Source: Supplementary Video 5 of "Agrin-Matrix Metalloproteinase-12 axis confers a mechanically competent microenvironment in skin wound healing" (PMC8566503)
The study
The authors ask how the extracellular matrix proteoglycan Agrin and the matrix metalloproteinase MMP12 bear on skin wound repair, using mouse wounds, skin explants and cultured keratinocytes, including measurements of cell stiffness, traction force and collective movement.

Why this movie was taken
It is one of a set comparing control siRNA cells, MMP12-depleted cells, and MMP12-depleted cells given a soluble Agrin fragment. This one shows MMP12-depleted HaCaT cells (a human keratinocyte line) with no added Agrin. Cells were grown around a hydrogel block on a fibronectin-coated silicone film; removing the block left a cell-free gap. Single panel: phase contrast in grey, with the sheet on the left and the gap on the right at the start. Green arrows are local velocity vectors from particle image velocimetry (PIV). The methods give imaging every 10 min over 24 h, but no clock is printed and the span of this clip is not stated. Axes are labelled in µm (about 6,600 by 2,500), although the cells look too large for that scale, so treat it with caution. The website watermark is not data.

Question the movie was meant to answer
How do keratinocytes lacking MMP12 move as a sheet next to a gap, and how are their velocities distributed and coordinated?

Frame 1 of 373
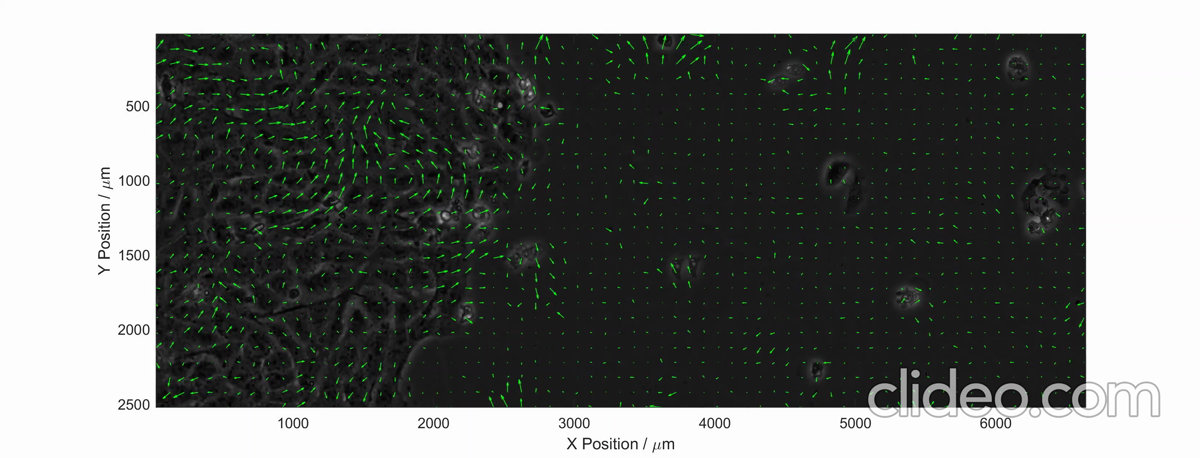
HaCaT keratinocytes form an epithelial sheet whose cells are coupled by cadherin junctions and grip the fibronectin-coated film through integrins. In such sheets, a newly freed edge usually prompts border cells to extend lamellipodia and pull outward. Tension passed through junctions then orients the followers, so advance depends on both traction and coordination. MMP12, a secreted protease, has been depleted here. The experiment asks whether its loss weakens outward drive, alignment between neighbours, or both; since no Agrin fragment was added, nothing is supplied to compensate. Depletion itself cannot be seen in phase contrast.

At the start, the sheet is motile but not organised toward the gap. The cells are packed and continuous up to an irregular margin, and their velocities align only in local patches: some groups move toward the gap, while a large interior group streams parallel to the edge and partly turns back into the sheet. Near the margin, outward motion is clearest in one lower stretch and weak or mixed elsewhere. Confluent sheets often show such swirls, so this pattern alone does not reveal an MMP12 defect. Rounded, bright cells sit on the margin and scattered in the gap, probably loosely attached or dying. Vectors over bare substrate do not represent sheet migration.

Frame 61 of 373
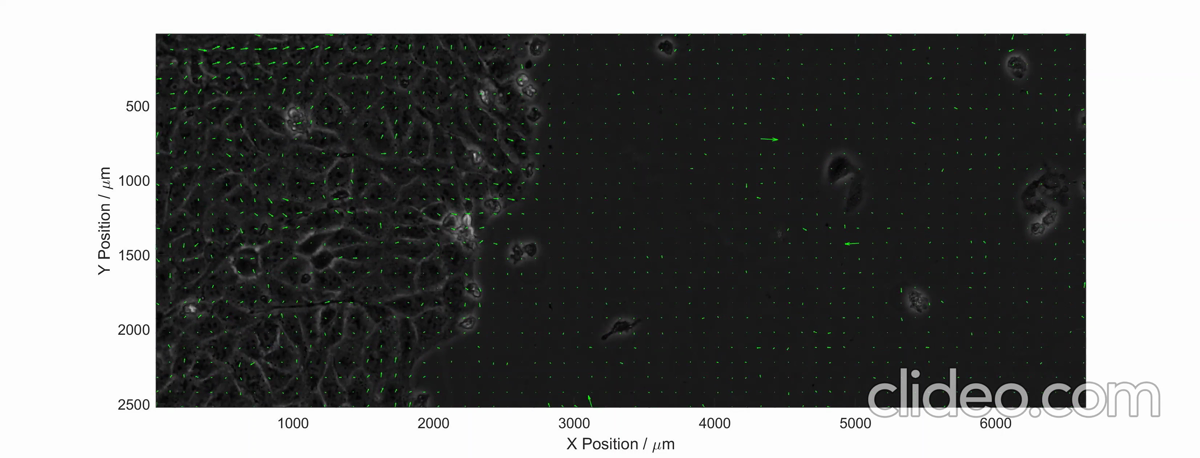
The MMP12-depleted sheet keeps flowing internally but gains little ground: its margin, including the lower recess, creeps outward by less than a cell width. Partway through, interior cells still stream in broad swirls while cells in a lower band move together toward the gap, so neighbours can align. That alignment did not become clear advance, perhaps because border cells lack sustained traction and no broad lamellipodial front is evident. The velocity vectors are much shorter later on, but this is not a slowing: cells at the upper rear shift at least as far between stills as before, so isolated outliers over bare substrate probably rescaled the arrows.

Within the sheet, one cell rounds up with bright borders and is later replaced by two dark, adjacent cells, probably daughters of a division. Another becomes bright, rounded and then granular, possibly dying. In the gap, a spindle-shaped cell appears and stays put, so the film probably still permits attachment. Without the control, poor advance cannot be assigned to MMP12 loss.

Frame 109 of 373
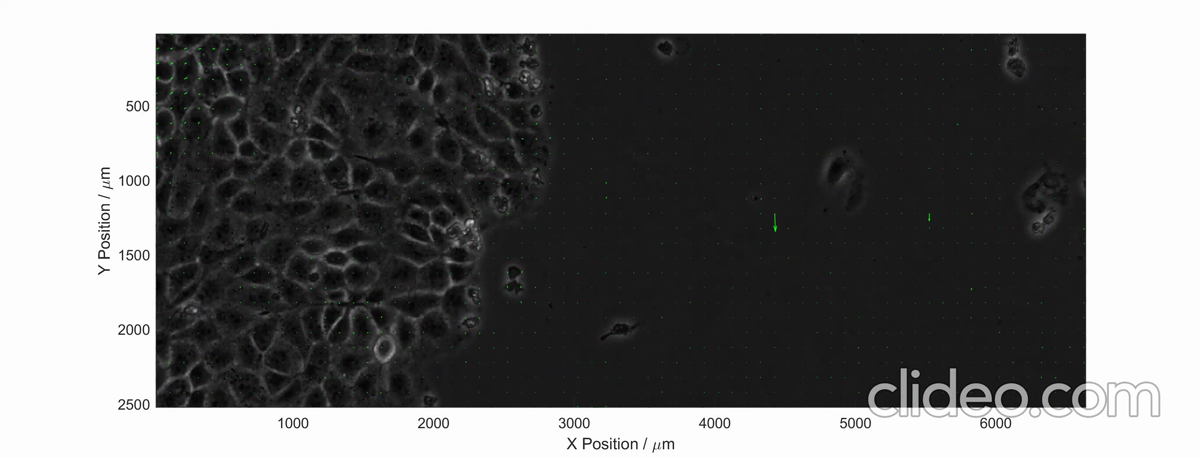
The MMP12-depleted sheet gains little ground while its interior packs into a tighter cobblestone. The upper margin barely moves and the lower recess fills only slightly, whereas many elongated interior cells become shorter, polygonal and more sharply outlined. Cells dividing without spreading outward would crowd in this way, though focus could add to the contrast. One cell a few rows behind the upper edge rounds up, then splits into two neighbours that stay in the sheet, so depleted cells still divide. Another rounds up near the lower recess; rounding alone could mean mitosis or the start of death.

Neighbours still coordinate in patches: the upper interior streams together and part of the upper edge briefly points outward, but this alignment does not last or become a clear advance. Long vectors return between short-vector frames, as expected if isolated outliers over bare film set the scale.

In the gap, a paired cell cluster pivots in place, while a granular cell drifts and disappears, so it was probably poorly attached.

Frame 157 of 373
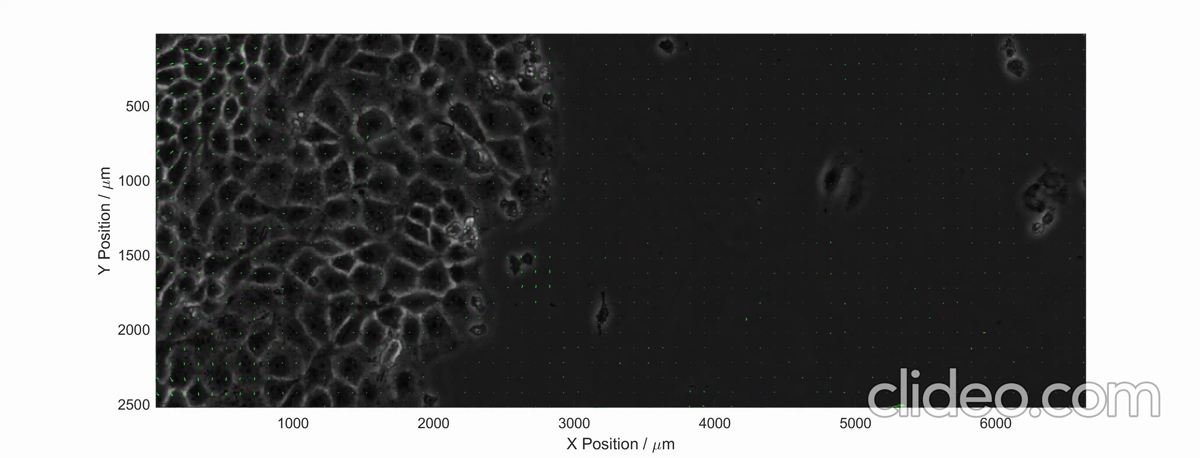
The MMP12-depleted sheet pushes cells forward from its rear, but that motion dies out before reaching the margin. Cells at the far interior edge surge toward the gap, most strongly from mid-interval; the upper stream heads gapward while a lower group curves along the sheet. A few cell widths ahead, neighbours shift several times less, and the margin creeps only a fraction of a cell width. The arriving cells become smaller, often narrow across the flow and bright-edged, as expected if they are squeezed and grow taller against slower cells. Inflow therefore adds to division as a source of crowding. Local alignment is present, but the drive is not relayed to the front, perhaps because border cells pull weakly or junctions transmit little tension; vectors cannot separate these.

The cell that had rounded near the lower recess does not divide: it shrinks into a bright, crumpled ellipse and stays that way, so it is probably dying. Another interior cell rounds up late, and mitosis or early death are both possible for it. The spindle-shaped cell in the gap reorients and shifts slightly toward the sheet, so it no longer "stays put": a depleted cell can probably still move individually on this film.

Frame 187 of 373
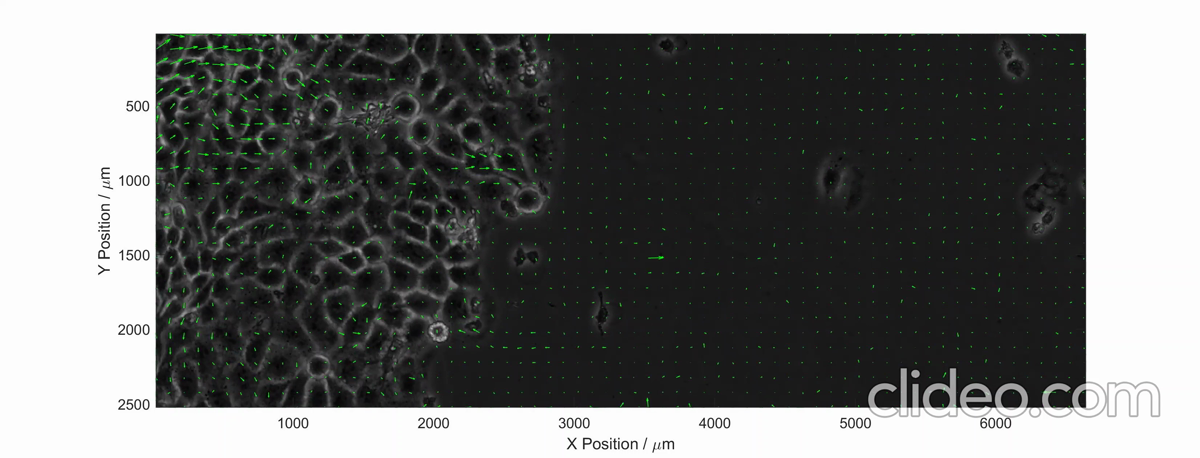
The MMP12-depleted sheet's rearward push now spreads as a broader upper stream, but the margin still hardly advances. Cells at the rear first veer along the sheet, then turn gapward together, and the aligned region later reaches deeper into the upper interior. Lower neighbours remain mixed, some briefly moving backward. This supports the earlier view that depleted cells can align locally without sustained advance at the border. A short outward patch behind the edge is too brief to count as relay.

The interior cell that rounded late becomes bright and blebbed, then collapses into a tangle of strands lying in the sheet, so it died, probably by lysis or late apoptosis. The crumpled cell near the lower recess also breaks into granules. No gap opens at either site, suggesting that neighbours keep the layer sealed.

Several more cells round up, including one at the lower margin and one on the border at the lower end of the upper lobe. Mitosis, crowding or early death could each explain this; rounding alone cannot tell them apart.

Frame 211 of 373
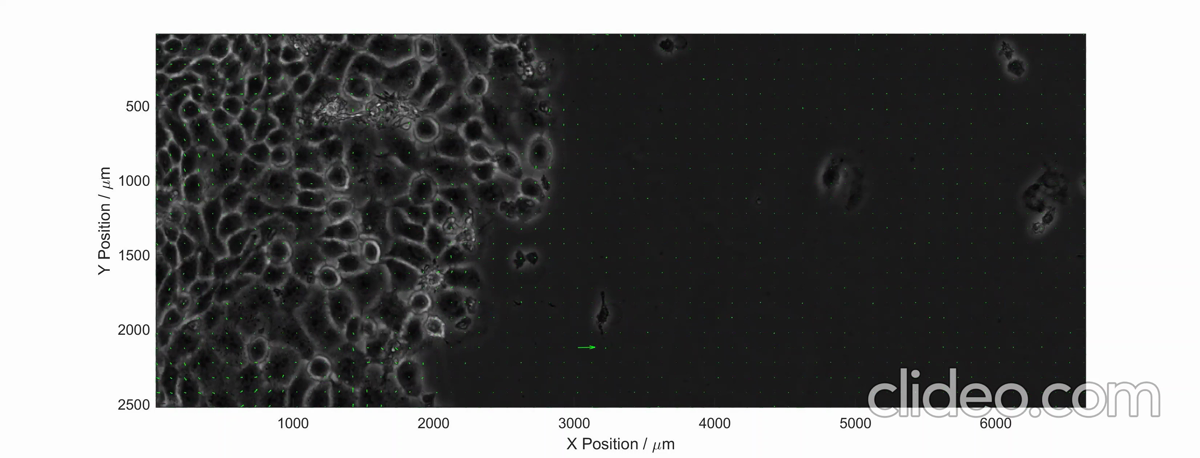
The MMP12-depleted sheet keeps turning over cells while its edge stalls: the rounded cells left ambiguous before now take opposite fates. One interior cell becomes two small, adjacent cells, as expected after mitosis. The rounded border cell at the end of the upper lobe also probably divides: it flattens, shows a bright line between two dark bodies and ends as two neighbours still on the edge. Border cells there can therefore round, divide and respread, without moving the margin outward. Beside the earlier corpse, a rounded neighbour blebs and breaks into granules; a second, on the corpse's other side, does the same later. Their remains join into one strip, but no bare gap appears around it. The clustering could reflect local crowding or damage, though chance cannot be excluded, and MMP12 loss cannot be blamed without the control. Another cell near the lower margin also turns granular, probably dying.

The upper rear stream still heads gapward, then weakens as a patch below it turns along the sheet. The rear cells finish smaller and rounder, supporting continued compaction while the margin hardly moves. The final near-absence of vectors does not show arrest, because one outlier over bare film probably rescaled them.

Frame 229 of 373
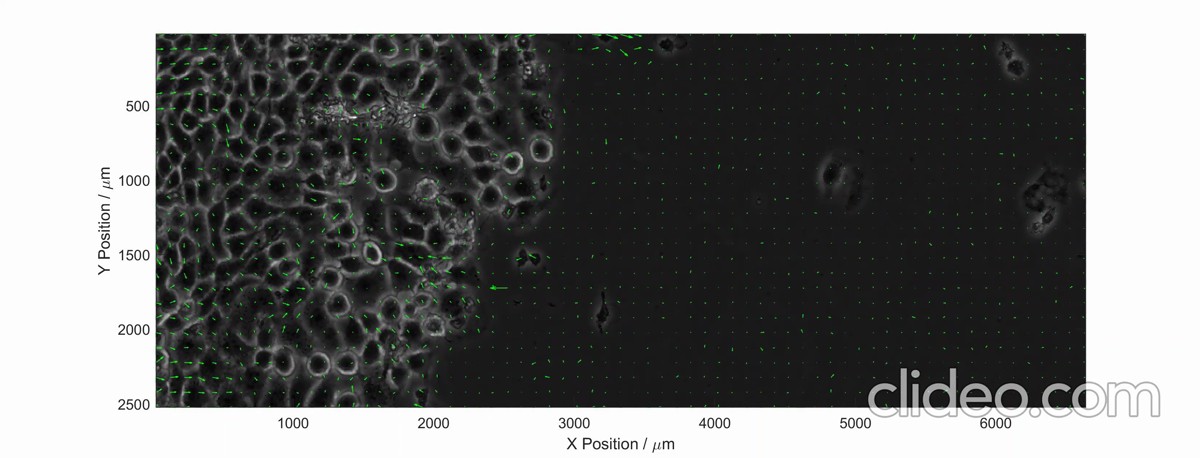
The MMP12-depleted sheet is now losing cells along its own border, and the visible margin still gains no ground. The dying patch at the mid-margin enlarges early as adjoining material blebs and turns granular. A rounded cell just below it then breaks up the same way, and by the end at least one interior cell has a rough, blebbed outline. Border cells that die cannot pull followers outward, so this loss probably adds to the stall, although the margin was already static before it began.

Beyond the upper margin, by contrast, a thin, flat film carrying at least one cell begins to enter the gap from outside the field, under long vectors that point into the gap. The sheet just out of view is therefore spreading where the visible edge is not.

Vectors reappear across the sheet, confirming that their near-absence was not arrest. Rear cells head gapward, while lower-margin cells, then a mid-margin patch, point back into the sheet. This opposition would compress the layer and fits the continued crowding, but fragmenting cells can distort these border vectors.

More cells round up, including a row in the lower interior and two at the upper edge. Mitosis, weakened adhesion or early death could each explain this. Whether MMP12 loss promotes the deaths needs the control.

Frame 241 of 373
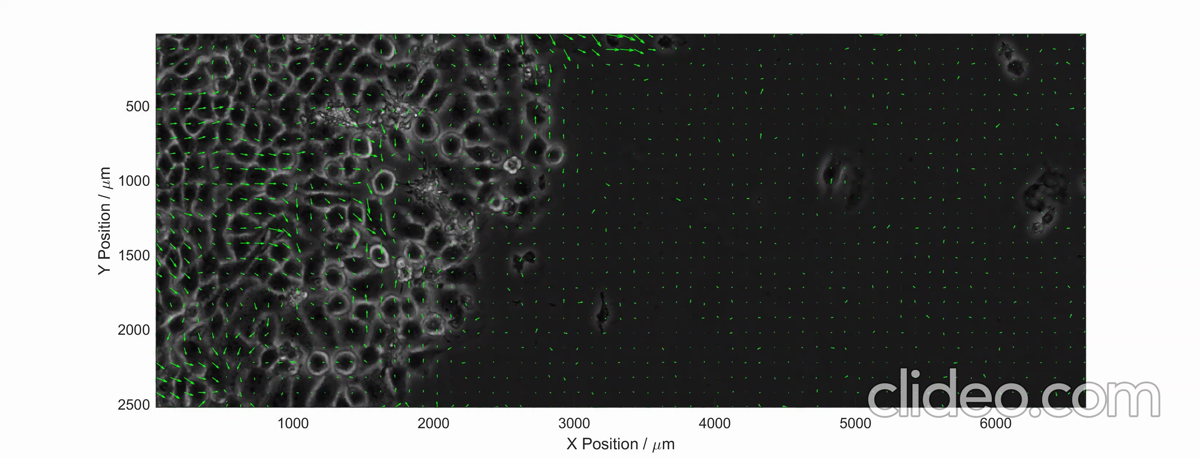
The MMP12-depleted sheet again drives cells gapward from its rear, but the flow turns aside before reaching the border. The rear stream becomes broad and well aligned. By the end, its front bends along the sheet just behind a zone of rounded cells, and a lower group also veers sideways. This pattern suggests that the slower, crowded cells ahead resist the push, so motion is redirected rather than relayed; most of the margin gains almost nothing. Part of the apparent speed-up may be arrow rescaling once the outlier over bare film vanished, but the change in direction does not depend on that. The exception is the flat film entering from outside the field: it now runs out into the gap ahead of the upper margin, and its cells carry the longest gapward vectors in view.

Cell loss continues: the blebbed interior cell collapses into strands, a rounded cell near the upper margin shrinks and blebs, and new granular cells appear lower in the sheet. No bare gap opens. One interior cell is replaced by two small neighbours, probably daughters. The rounded cell on the upper border likewise gives way to a dark, spread cell and a smaller rounded partner, so border cells still divide too. Division and death therefore run together, without showing whether MMP12 loss causes either.

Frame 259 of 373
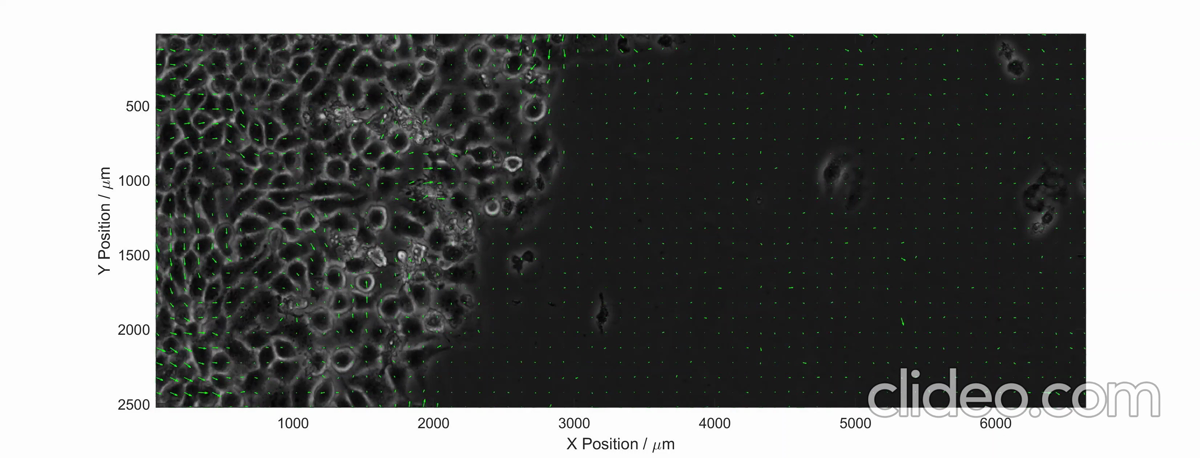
The MMP12-depleted sheet again moves from the rear without relaying that motion to most of its border. The broad upper stream breaks down, and gapward alignment shifts to the lower rear while cells above turn along the sheet. Short vectors ahead and nearly fixed margin cells suggest the push is still absorbed inside the layer. The rear cells end narrower and more tightly packed, consistent with continued compression. At the field's upper edge, however, the entering film joins the upper margin to a cell that had sat alone in the gap, several cell widths out. It is flat, with a thin smooth rim, as expected of cells that spread rather than pile up.

Death spreads near the existing remains. One rounded interior cell shrinks abruptly, then blebs, while a neighbouring granular patch enlarges and another appears beside it. One of two adjacent rounded cells lower down also disappears, leaving granular material, so it probably died rather than divided. No bare gap opens, so neighbours probably still cover the film.

Rounding is not always terminal: the rounded partner of the pair on the upper border flattens and elongates along the edge, as a daughter cell does when it respreads after division. This shows some border adhesion remains, but produces no clear advance there. Other interior cells newly round up, with mitosis or early death still possible.

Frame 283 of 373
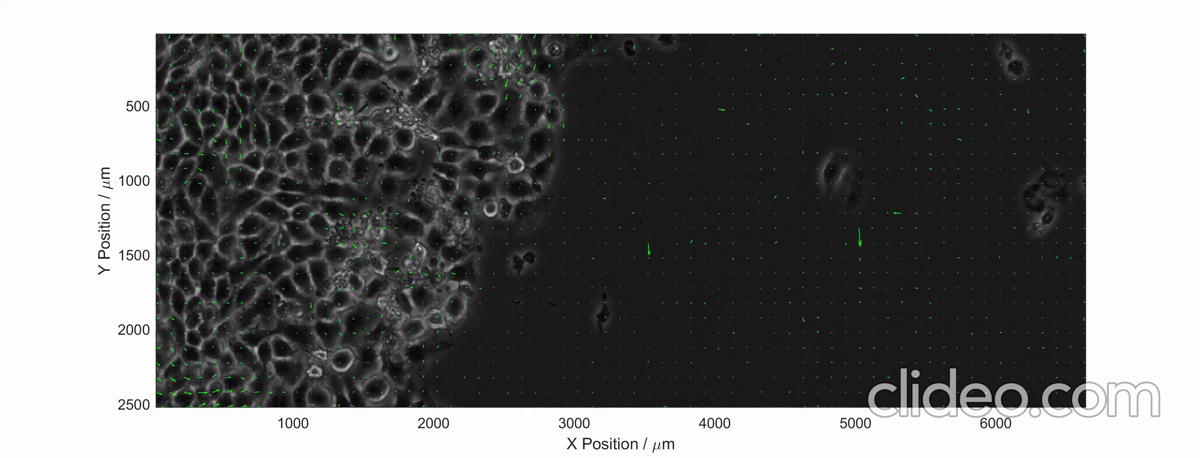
The MMP12-depleted sheet loses cells in a local cluster, while most of its margin gains almost no ground. Beside the existing remains, a flat-looking dark cell turns granular and its rounded neighbour collapses to a crescent. A second rounded cell just above them then swells and blebs into vesicles, and later a rounded cell nearer the lower margin becomes a granular patch. These ambiguous rounded cells therefore died rather than divided. The sequence suggests shared stress, such as crowding or local damage, but does not prove that one death triggers the next. A second cluster forms behind the upper margin, where rounded cells shrink into bright fragments next to the spreading film. On the border beside it, one rounded cell becomes two neighbours, probably by dividing.

Rounding and death remain separable: lower down, one cell blebs and shrinks into bright fragments while its rounded neighbour stays intact.

Midway, lower rear cells push gapward while lower-margin vectors mostly point inward, converging on the dying zone. Neighbours may be closing over lost cells, although collapsing debris can distort these vectors. Border cells there become rounder and brighter-edged, consistent with weaker spreading. The rear packs tighter, and no clear bare hole opens.

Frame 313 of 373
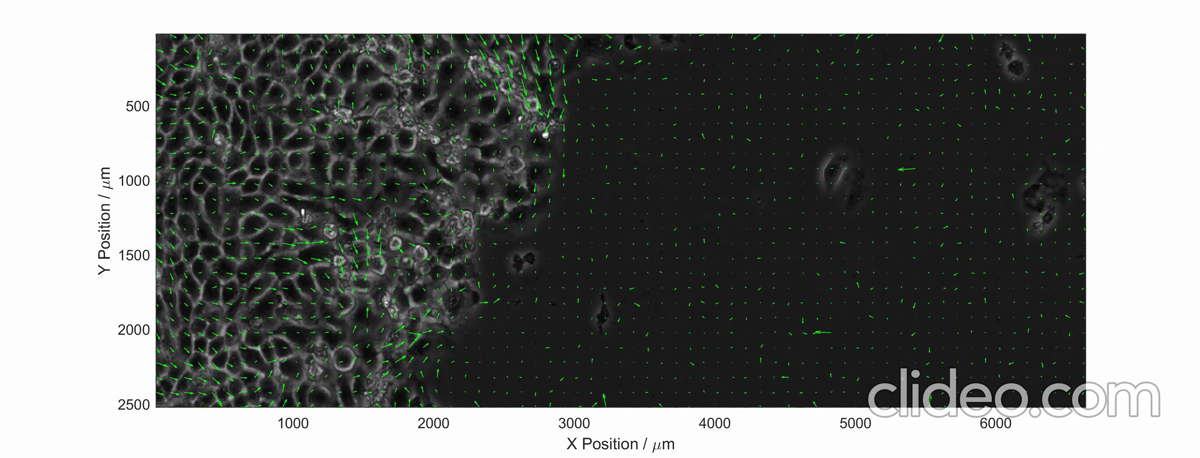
The MMP12-depleted sheet now moves coherently at its upper border, but along the edge instead of into the gap. Cells push in from beyond the field beside the flat film, and they move several times farther between stills than cells elsewhere at the front. Vectors there lengthen and align from mid-interval, and a chain of rounded, blebbing cells shifts with them while the cell-free margin just below gains almost nothing. Cells that have lost spreading and grip are probably being carried by neighbours or pushed from behind, so high local alignment need not mean productive migration; moving debris may also inflate these vectors.

Death widens beyond the lower cluster. A rounded upper interior cell blebs and shrinks, a cell at the tip of the old strands turns granular, and a rounded cell on the mid-margin collapses. The outer of two neighbouring cells on the upper border also blebs and fragments. Small bright remains also appear in the crowded rear, so crowding is a plausible stress there, though not a proven cause.

Late on, a middle band flows gapward from the rear while cells around the lower remains turn along the sheet. This again fits an internal push that the border does not convert into advance.

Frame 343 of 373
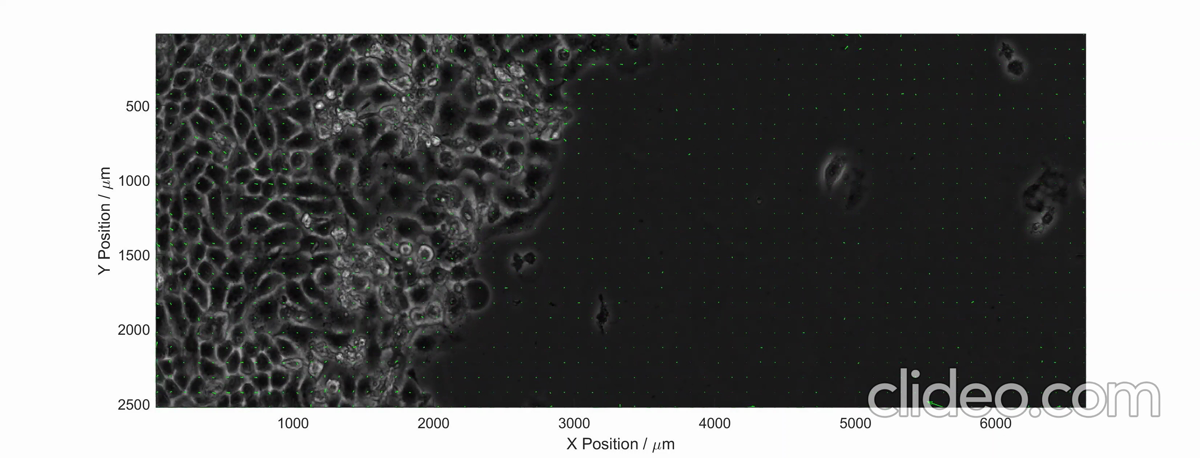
The MMP12-depleted sheet keeps losing cells where its internal flow runs out, and most of its border still makes no sustained advance. A middle rear band first pushes gapward into the lower dying cluster. There, one rounded cell after another blebs and becomes granular, so the separate remains merge into a broader patch. The large rounded cell lower down, intact until mid-interval, abruptly gives way to granular debris, so it died rather than divided. The converging push makes compression a plausible stress, but cells may also be drawn toward neighbours that are collapsing.

Flow then shifts to the lower rear, where cells move diagonally along and toward the gap. At the upper border, the cells coming in from beyond the field turn obliquely outward and fill the corner behind the flat film, the one place where the edge gains. The final near-loss of vectors is probably rescaling, not arrest.

Some cells between the two dying zones look broad and flat, and one border cell at the mid-margin stretches flat along the edge, so some spreading capacity remains. It brings little gain. At the lower border, a dark, granular cell inflates a smooth, balloon-like bleb into the gap, which grows to about a cell's width or more and persists, as in a cell swelling as its membrane fails. No clear bare hole opens behind the edge, so survivors probably still cover the film.

